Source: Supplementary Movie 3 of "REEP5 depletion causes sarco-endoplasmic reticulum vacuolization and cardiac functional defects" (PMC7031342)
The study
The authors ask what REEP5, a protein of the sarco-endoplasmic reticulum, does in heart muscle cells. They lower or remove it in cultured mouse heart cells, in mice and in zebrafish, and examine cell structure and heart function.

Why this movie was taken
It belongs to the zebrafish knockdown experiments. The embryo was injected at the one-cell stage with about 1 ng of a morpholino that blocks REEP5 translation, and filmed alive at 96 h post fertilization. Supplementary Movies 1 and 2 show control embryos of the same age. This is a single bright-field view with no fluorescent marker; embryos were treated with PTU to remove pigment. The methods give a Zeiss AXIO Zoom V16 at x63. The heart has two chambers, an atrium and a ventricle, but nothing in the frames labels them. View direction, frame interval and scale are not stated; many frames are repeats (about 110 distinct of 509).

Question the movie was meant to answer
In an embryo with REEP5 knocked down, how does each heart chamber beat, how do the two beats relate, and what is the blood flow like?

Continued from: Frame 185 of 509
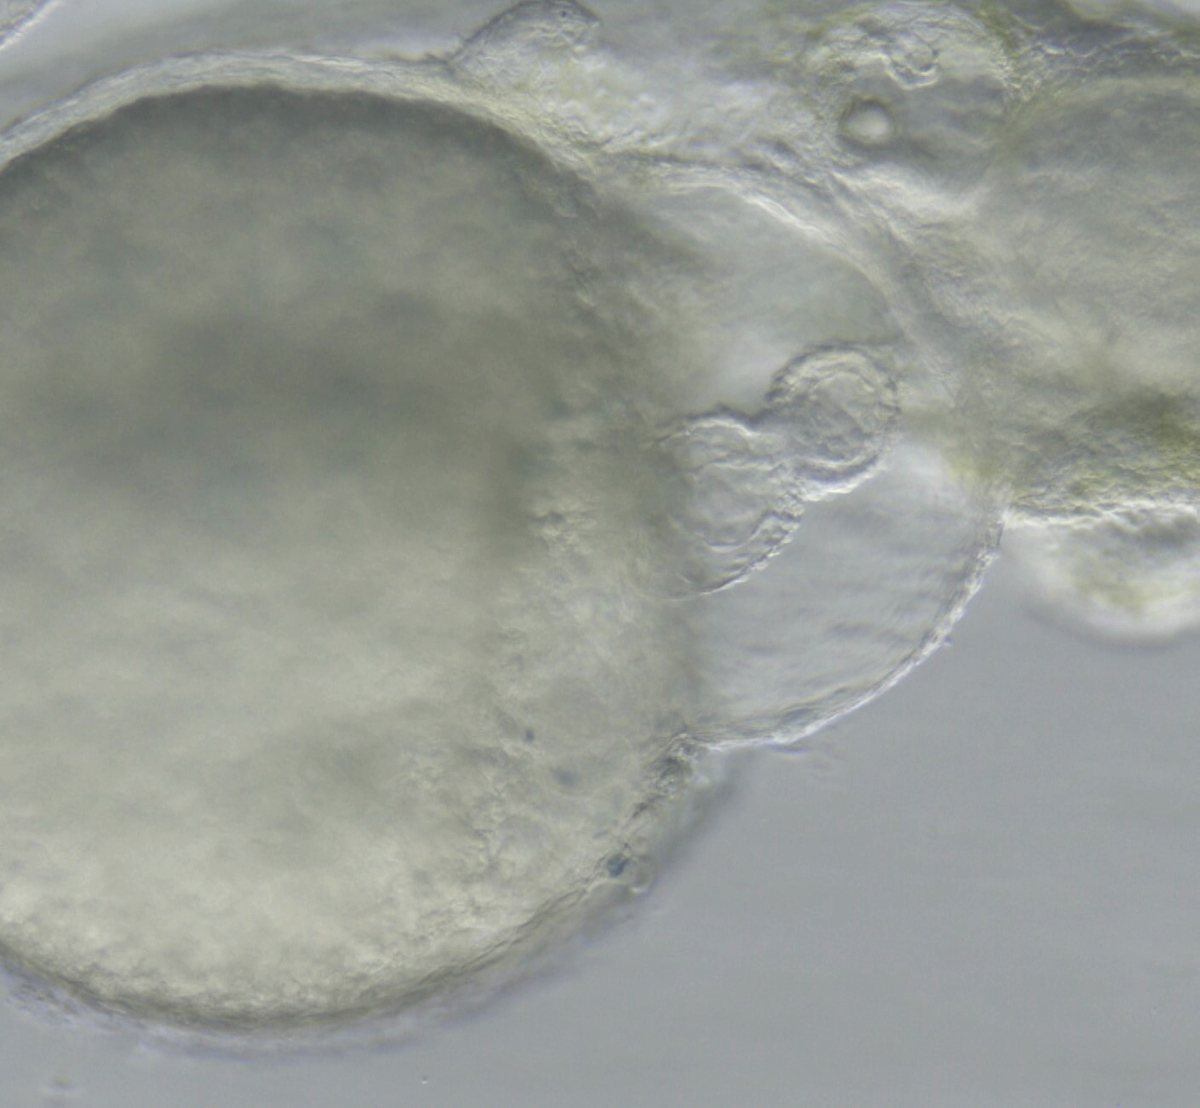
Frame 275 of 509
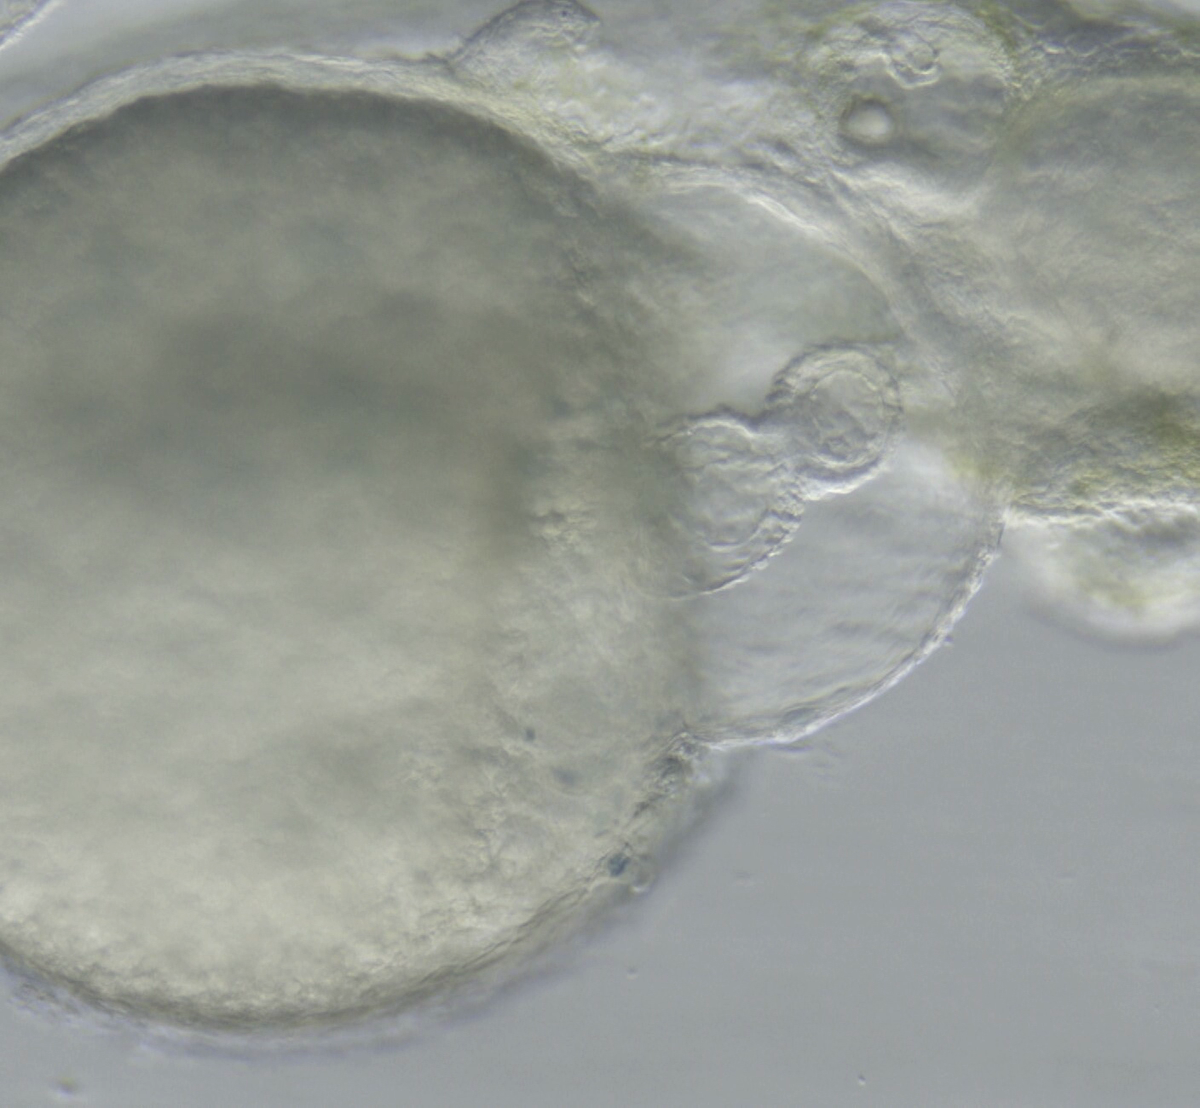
The heart keeps its fast atrium and slow ventricle, with no sign of progressive dilation or arrest. The atrium contracts four times, near frames 198, 222, 246 and 270, but the ventricle squeezes only once, near frame 232, directly after the second. Both its upper and lower outer walls then pull in, and they have let go by the next atrial beat. Its previous squeeze was three atrial beats earlier, so the three-to-one pattern holds for another cycle.

The ventricle is rounder and more open now than at frame 185 because an atrial contraction at frame 270 has just pushed into it, and it has not answered. After other unanswered beats the lumen also rounds out and then turns oblique again while the outer wall barely moves. This narrowing is therefore probably passive: the lining recoils, or fluid slips back through the canal. Such filling without ejection would waste much of the atrium's work. The coarse texture near the lower ventricular lining looks the same at each full phase, so attached tissue is likelier than moving blood. Flow remains unproven and the oedema is unchanged.

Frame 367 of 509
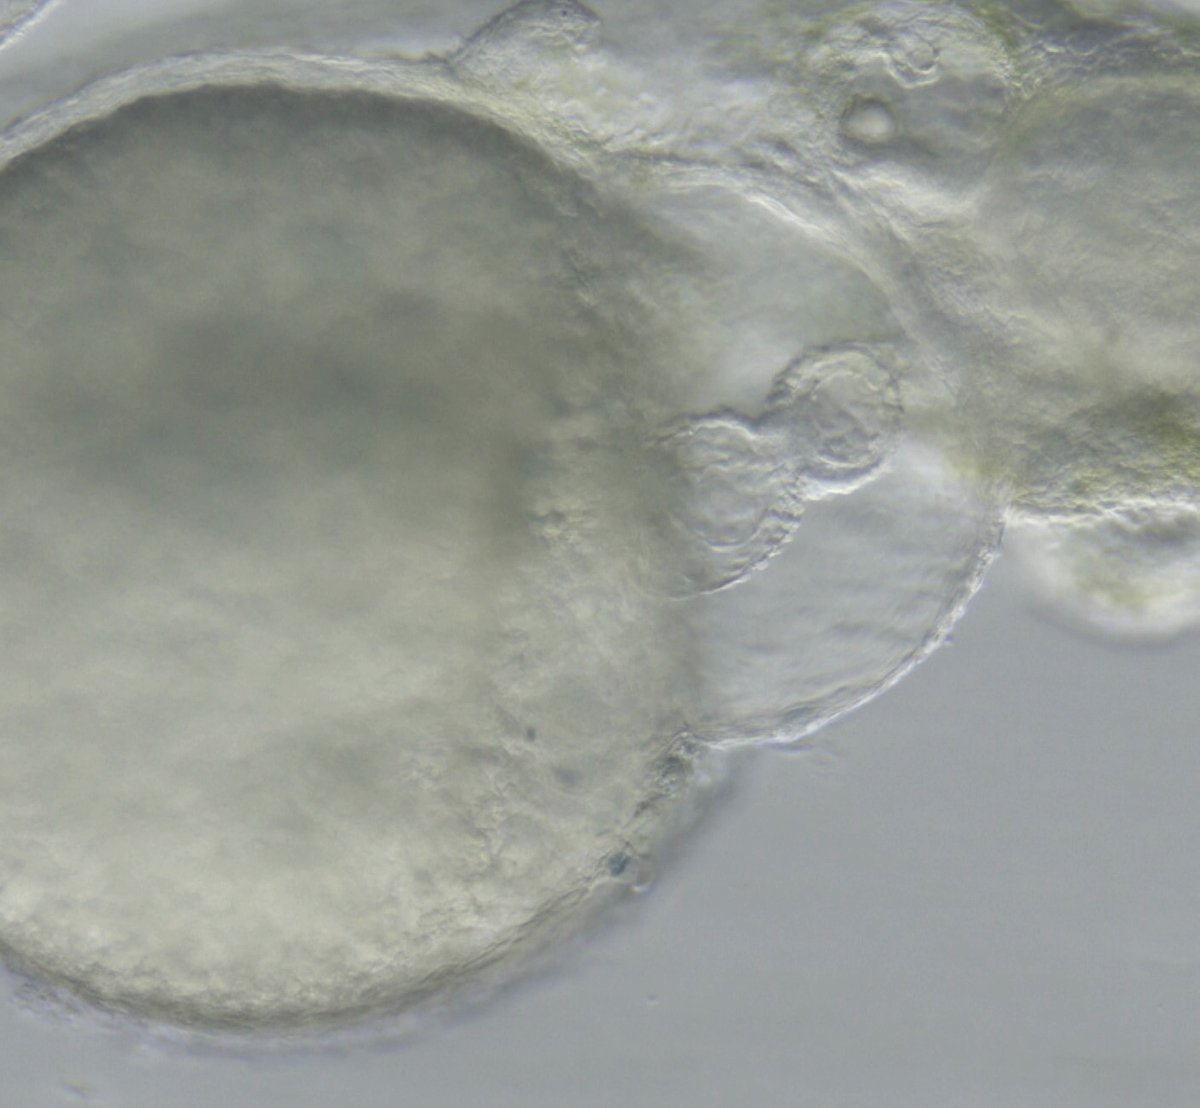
The atrium again beats about three times for each ventricular squeeze, and the pattern has neither improved nor worsened since frame 275. Atrial contractions come near frames 289 to 294, 313, 337 and 361. The ventricle squeezes after the first of these, with its upper wall drawing in from frame 299 and its lumen collapsing by frame 304, and it has let go by frame 313. It does not answer the beats at 313 and 337. At frame 367, just after the fourth, it is full and its upper wall has edged inward, so its next squeeze is probably starting, on the third atrial beat again.

The unanswered beat at frame 337 is informative because the ventricle had by then been mechanically relaxed for about one atrial beat. Either its cells remain electrically refractory after they relax, or the impulse dies in the canal; wall motion cannot tell these apart. Neither chamber shows a moving column of blood cells, and I see no obvious pool of them on the yolk beside the atrium. Cells out of focus could be missed. The oedema and the spacing between lining and outer wall are unchanged.

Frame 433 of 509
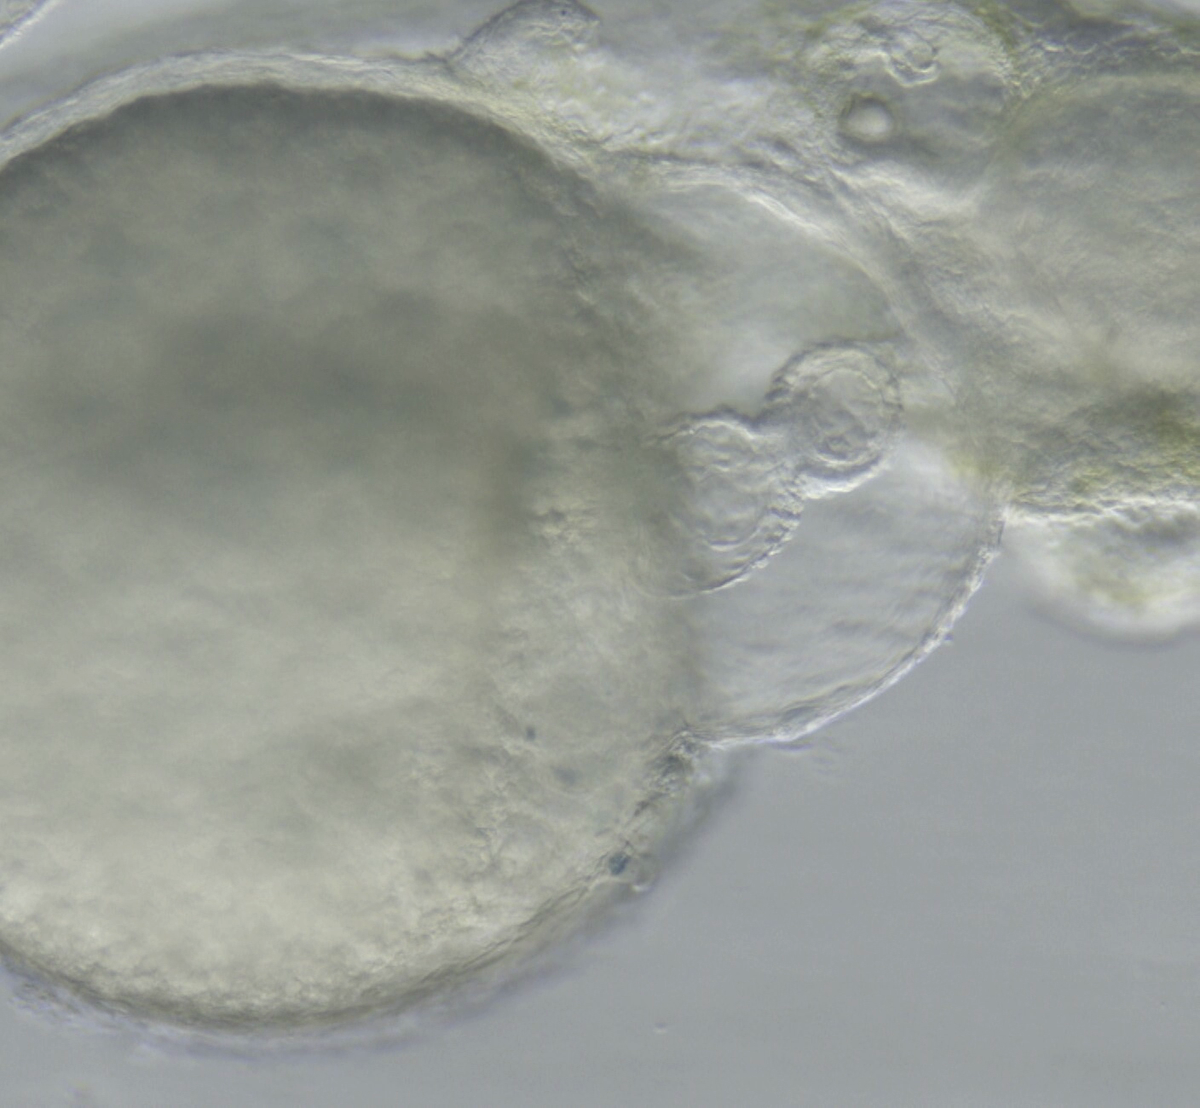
The atrium keeps outpacing the ventricle. The squeeze that was starting at frame 367 is complete by frame 371: the ventricle's outer wall draws in above and below, its lumen turns oblique, and the upper wall springs back by frame 380. The atrium then contracts near frames 380 to 385, 404 and 428. The ventricle ignores the first two, and at frame 433 it is round and open, freshly filled by the third. If the pattern holds, this is the beat it should answer.

The atrial contraction is strong and clear: near frame 404 the free lower wall tucks well inward and buckles into folds while the shoulder by the canal bulges, and in other beats the shoulder is caught later, flattened to a slope. Atrial cells evidently release calcium and shorten together, so the failure lies downstream, in the canal or the ventricle. The ventricle shortens visibly when it does beat, so its low beat frequency may cost at least as much output as weak shortening. The dark texture low in the ventricle persists without streaming away, and the oedema remains; effective forward flow is still not visible.

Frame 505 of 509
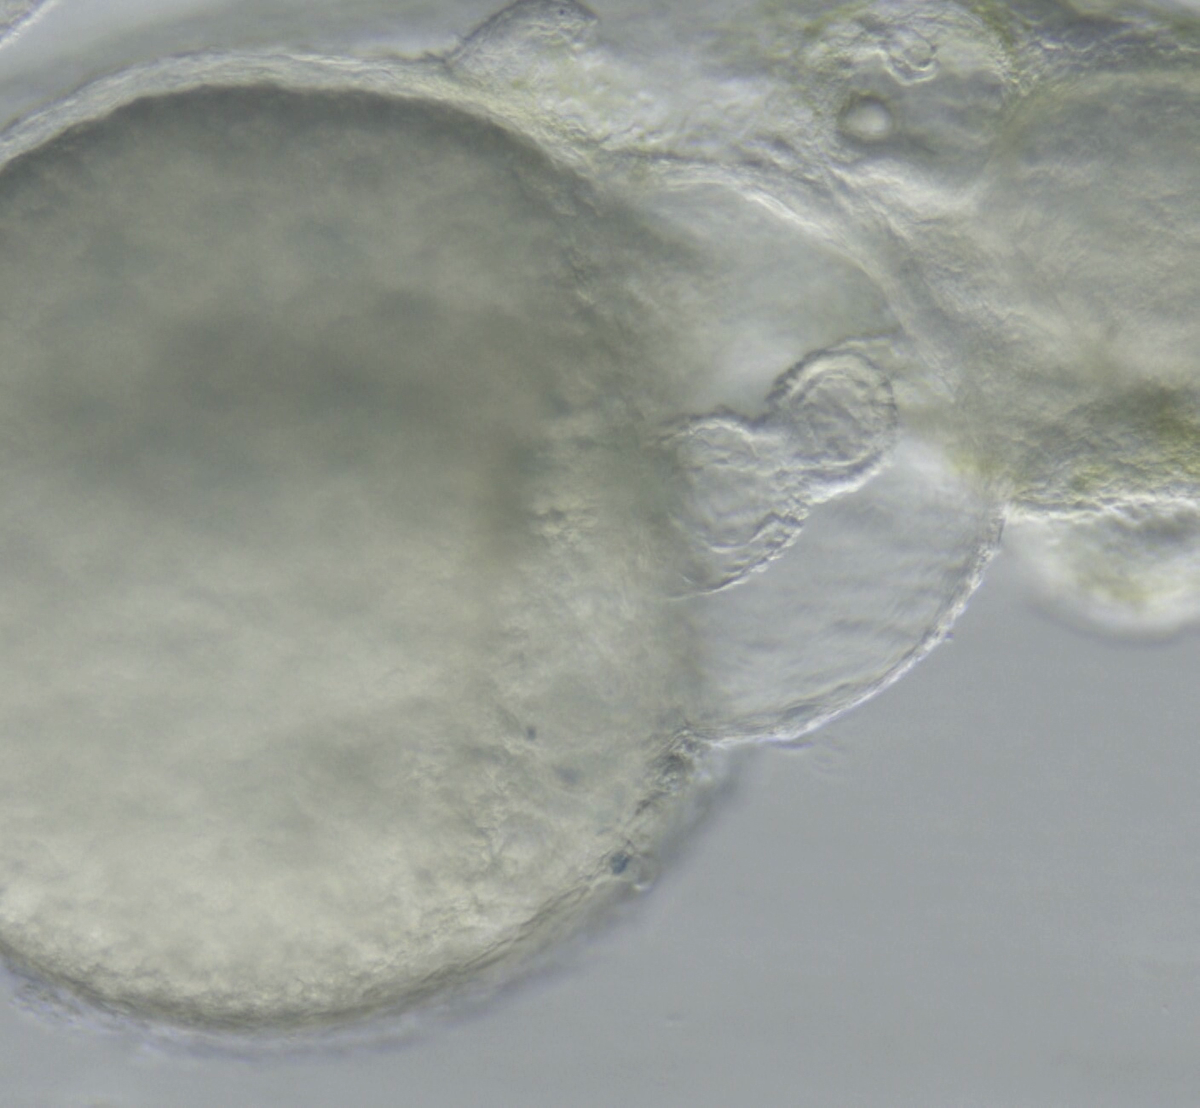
The ventricle is caught at the start of a squeeze, on the third atrial beat since its last one. After frame 433 it contracted, with its outer wall in by frame 438. The atrium then beat near frames 452, 472 to 476 and 496 to 500. The first two drew no ventricular contraction. In the third, the atrium's free lower wall tucks in, the shoulder by the canal sinks, and one image later the ventricle's upper outer wall has pulled inward and the band between it and the lining has widened. The lower outer edge has not yet followed, so the contraction probably begins unevenly or the chamber is shifting as it starts.

Successive ventricular squeezes have begun about 68 frames apart and atrial beats about 23, a three-to-one rhythm, with each squeeze soon after an atrial beat. That locking favours a partial conduction block over fully independent chambers. Still no stream of blood cells appears, and the oedema remains. Impaired calcium handling after REEP5 loss could prolong ventricular recovery or weaken conduction in the canal, but arrested looping, oedema or nonspecific morpholino effects could also do so.

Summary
The atrium, lying against the yolk, should fill the ventricle, and each atrial beat should trigger one ventricular beat that ejects blood toward the gill arches. Each squeeze needs cardiomyocytes to release calcium together, partly from the sarcoplasmic reticulum where REEP5 resides. Here that partnership has broken down in a regular way: the atrium beats about three times for each ventricular squeeze. The atrium contracts every 23 frames or so, 22 times in all, its free lower wall tucking in before the shoulder by the canal sinks. The ventricle's outer wall draws in only eight times, beginning near frames 25, 92, 164, 232, 299, 371, 438 and 505, about 68 frames apart. Each squeeze follows soon after an atrial beat, and the next two atrial beats go unanswered. After most unanswered beats the ventricular lumen rounds out, then settles back to an oblique shape without the outer wall shortening. The heart is small, nearly straight and surrounded by a fluid-swollen pericardium throughout. Neither the pattern nor the oedema changes, so this is a stable defect rather than progressive failure.

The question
Largely answered. The atrium beats regularly and contracts clearly. The ventricle contracts at one third of that rate, its diameter shrinking by roughly a tenth at each squeeze (frame 30 against frame 20). Each squeeze keeps nearly the same delay after its atrial beat, which favours partial, three-to-one atrioventricular block over two independent rhythms; with about five images per atrial beat, small changes in delay would be missed. Blood flow is very low or absent: no stream of cells crosses the canal, and the ventricle's inner texture returns almost unchanged from cycle to cycle, whereas in the side-view control heart the cell-filled texture changes from beat to beat. Clear plasma would be invisible. Rate and output in real units cannot be calculated. One embryo cannot tie the defect to REEP5 loss.

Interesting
First, where does the impulse fail? In the zebrafish breakdance mutant, slow ventricular repolarisation makes every other atrial beat fail (PMC7844309). Here the ventricle's upper wall lets go by the next atrial beat, yet the one after that also fails, when the muscle already looks relaxed. Refractoriness outlasting contraction, or block in the canal, would both fit. I am confident of the ratio, unsure of the site. Optical mapping of voltage and calcium across the canal would separate them, and rescue with morpholino-resistant REEP5 mRNA would test specificity.

Second, the ventricle's inner contour stays well separated from its outer wall, even when full. This may be retained cardiac jelly, from delayed maturation or lack of flow, or simply thick myocardium. I am moderately sure of the gap, unsure of its cause. Endocardial and myocardial reporters with hyaluronan staining would test it.

Third, the atrium's lower wall carries regular ridges (frames 1, 117 and 367), and folds as it contracts (frames 40 and 404). They could be bulging, poorly attached cardiomyocytes or buckling of a small, underfilled wall. The ridges are fairly clear, their identity is not. Membrane-labelled cardiomyocytes with junction staining, in REEP5 mutants and in controls with reduced filling, would distinguish these.

